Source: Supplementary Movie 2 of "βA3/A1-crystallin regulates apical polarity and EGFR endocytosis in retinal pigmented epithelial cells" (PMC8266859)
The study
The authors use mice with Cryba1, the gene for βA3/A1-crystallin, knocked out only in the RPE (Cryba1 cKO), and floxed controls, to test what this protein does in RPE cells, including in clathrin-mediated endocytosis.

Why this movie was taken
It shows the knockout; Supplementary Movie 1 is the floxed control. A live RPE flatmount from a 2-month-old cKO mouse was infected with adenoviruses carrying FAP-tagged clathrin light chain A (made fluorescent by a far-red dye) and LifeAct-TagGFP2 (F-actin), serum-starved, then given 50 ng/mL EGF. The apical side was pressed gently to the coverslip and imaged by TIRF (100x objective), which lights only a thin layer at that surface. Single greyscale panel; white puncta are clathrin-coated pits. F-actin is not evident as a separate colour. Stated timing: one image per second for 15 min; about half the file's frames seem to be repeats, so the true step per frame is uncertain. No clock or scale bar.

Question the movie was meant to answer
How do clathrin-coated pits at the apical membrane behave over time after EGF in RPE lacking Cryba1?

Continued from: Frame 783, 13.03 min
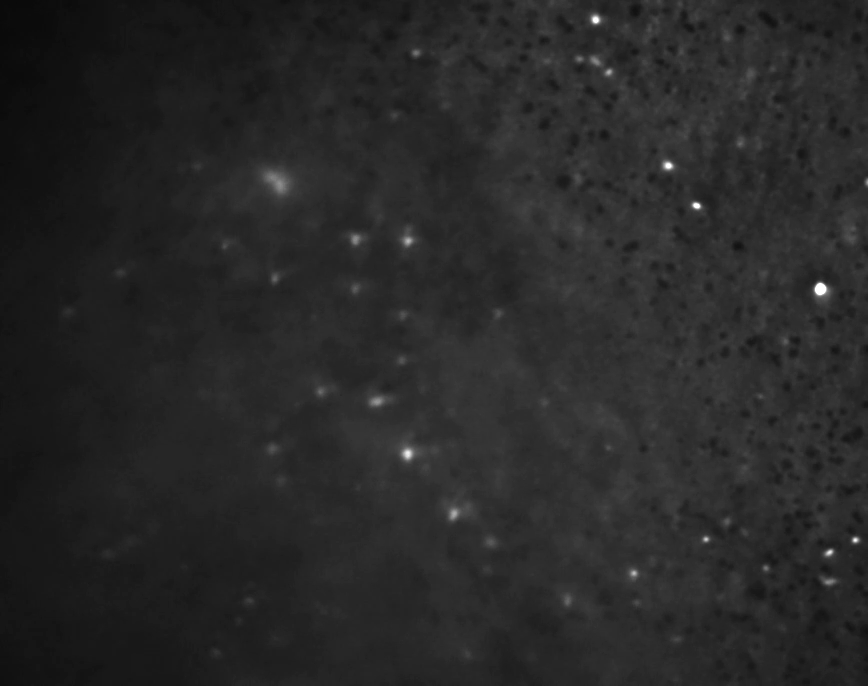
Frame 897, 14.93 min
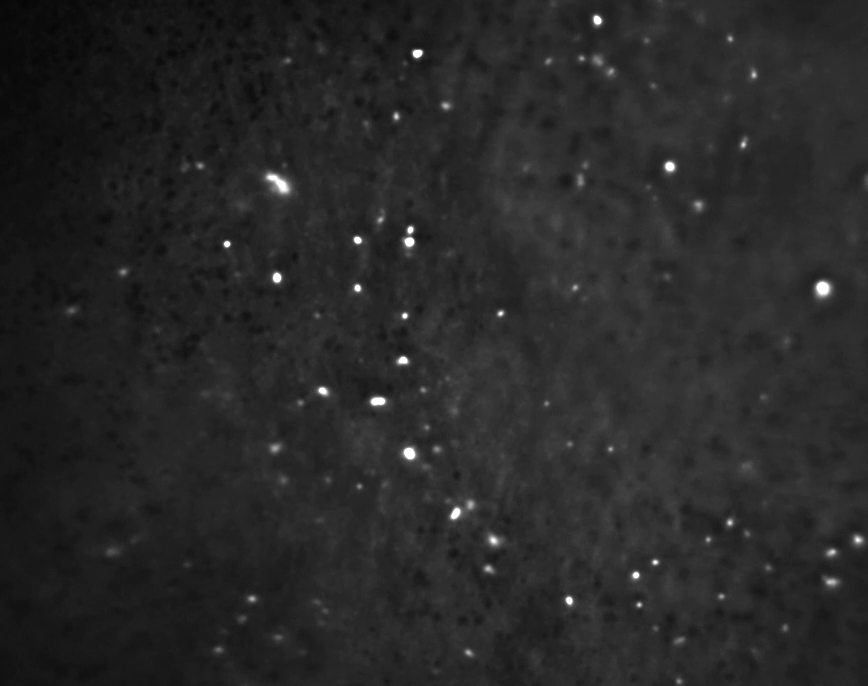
The same clathrin assemblies return in place in the knockout cells once focus recovers, by about 13.2 min. This confirms that their loss at 13.03 min was optical, not uncoating. Nearly all of them then persist to the end of the interval, about 100 seconds on the provisional clock. The faint puncta right of the elongated pair also stay, slowly dimming, and no clear new coat appears there.

Turnover is limited to slow change at a minority of sites. The small neighbour above a bright upper-central punctum keeps gaining clathrin, and one near the lower edge brightens by nearly half. One at upper right and one right of the pair lose signal gradually. None vanishes abruptly, so vesicle release isn't evident.

Late in the recording, then, a few assemblies still recruit or lose clathrin among a dominant stable population, probably plaques, clusters or stalled coats. Clathrin exchange within saturated spots would be invisible, and bleaching favours seeing bright structures. Assembly survives βA3/A1-crystallin loss, but whether turnover slows depends on the floxed control.

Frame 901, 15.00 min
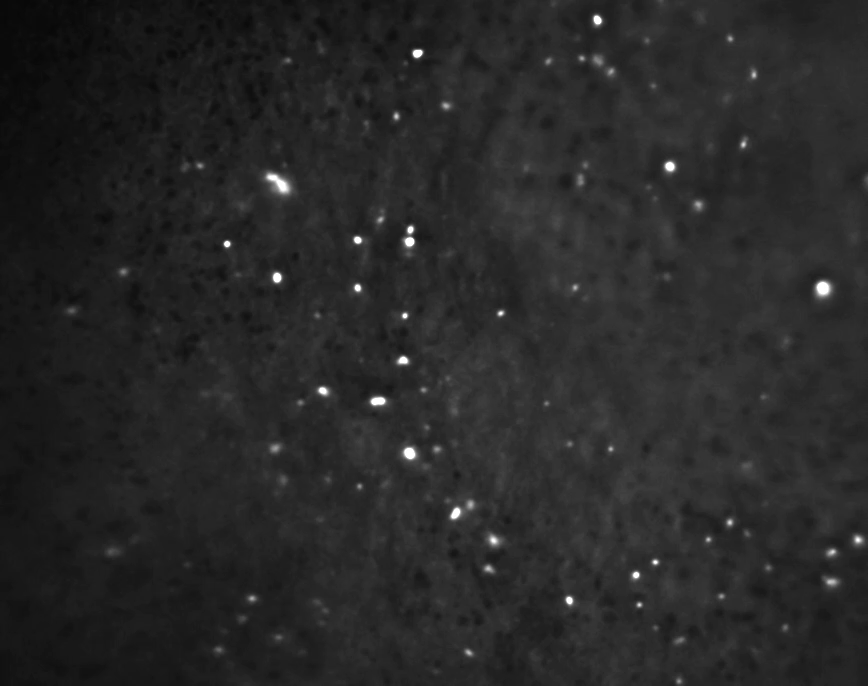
The clathrin coats on the knockout apical membrane show no resolvable assembly or loss in these last four nominal seconds. All the brighter puncta keep their place and almost all their signal. The faint puncta right of the elongated pair remain too, and their slight dimming is no larger than the shift in the haze around them, so it needn't be uncoating.

Four seconds is too short to test pit lifetime; it might have caught an abrupt scission and uncoating, and none is evident. The recording therefore ends with persistent bright assemblies and a few slowly changing ones. The bright ones are partly what remains visible after bleaching, so they may overstate how static the knockout's clathrin is. But in the floxed control movie, which also fades, only about half of the visible assemblies keep most of their signal for two minutes late in the recording, against nearly all here. Clathrin assembly continues without βA3/A1-crystallin, and slowed turnover is now likely, though this rests on one movie of each genotype.

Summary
Clathrin coats assemble on the RPE apical membrane to take up receptors such as EGFR. Normally a pit matures, pinches off and uncoats. Here the knockout cells begin with many dim clathrin puncta and a few bright ones. Most fine puncta lose about half their signal by 0.6 min and fade further by 3.83 min, smoothly and together. Bleaching probably contributes, but coat loss isn't excluded; the floxed control shows a similar decline. From about 1 to 11 min, clathrin rises and falls at individual sites. Coats often build within one to two minutes but empty more slowly, and many keep a remnant, as beside the elongated pair from 8 min on. No abrupt loss suggesting scission is evident. Sites that recruit clathrin strongly tend to persist, so by 11.43 min the membrane carries more bright, compact assemblies than at 3.83 min. Nearly all remain at 13.00 and 15.00 min. The synchronous fading just before 11.8 min and at 13.03 min was focus drift. All durations depend on an uncertain frame interval.

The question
Largely, with the control beside it. After EGF, apical clathrin assemblies still form without βA3/A1-crystallin, but once the early fading is over they mostly stay. Between 8 and 14 min, about 99% of visible assemblies keep over half their signal for two minutes, against about half in the floxed control; between 2 and 8 min it is 98% against about 82%. Several control puncta vanish within roughly 10-20 s, whereas the same test finds none here. This supports slowed or stalled turnover. It isn't proof: there is one movie per genotype, from regions that differ in pigment and focus, and late control structures look larger and more clustered, so may not be pits. A rough persistence measure over 100 s in the paper's second pair of movies, with FNBP1, shows no clear difference. There is no cargo label, so EGFR uptake isn't measured, and bleaching may hide dim, faster pits.

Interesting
1. Some sites seem to recruit clathrin repeatedly. A spot to the upper left of the elongated pair is strong at 0.00 min, falls to under a third by 3 min and is brighter than at the start from about 12 min; one above centre dims by 4 min and regrows. The bright spot just below the pair dips only modestly before growing. These may be endocytic hotspots or plaques that regrow; in cultured cells hotspots release successive pits, and plaque intensity fluctuates [PMC2731173]. Moderate confidence. Test: co-image AP2 and dynamin, tracking each site.

2. The assembly population becomes more static with time. About 44% of sites change by a fifth or more per minute near 2 min, but only 10-20% by 11-14 min, while the control does not slow this way. Coats may stall as EGF signalling proceeds, or starvation, light or pressing on glass may slow turnover. Moderate confidence in the trend, low in the cause. Test: compare both genotypes with and without EGF, at lower light dose, and use FRAP to detect hidden clathrin exchange.

3. The large spot near the right edge grows from diffuse at 0.00 min to intense and round by 11.43 min, probably too bright for a typical single pit. It shrinks when focus moves at 13.03 min, so part of its size is blur. It may be a plaque, a clathrin-bearing endosome or a probe aggregate. Low confidence about its identity. Test: label EGFR and EEA1, then use correlative electron microscopy.

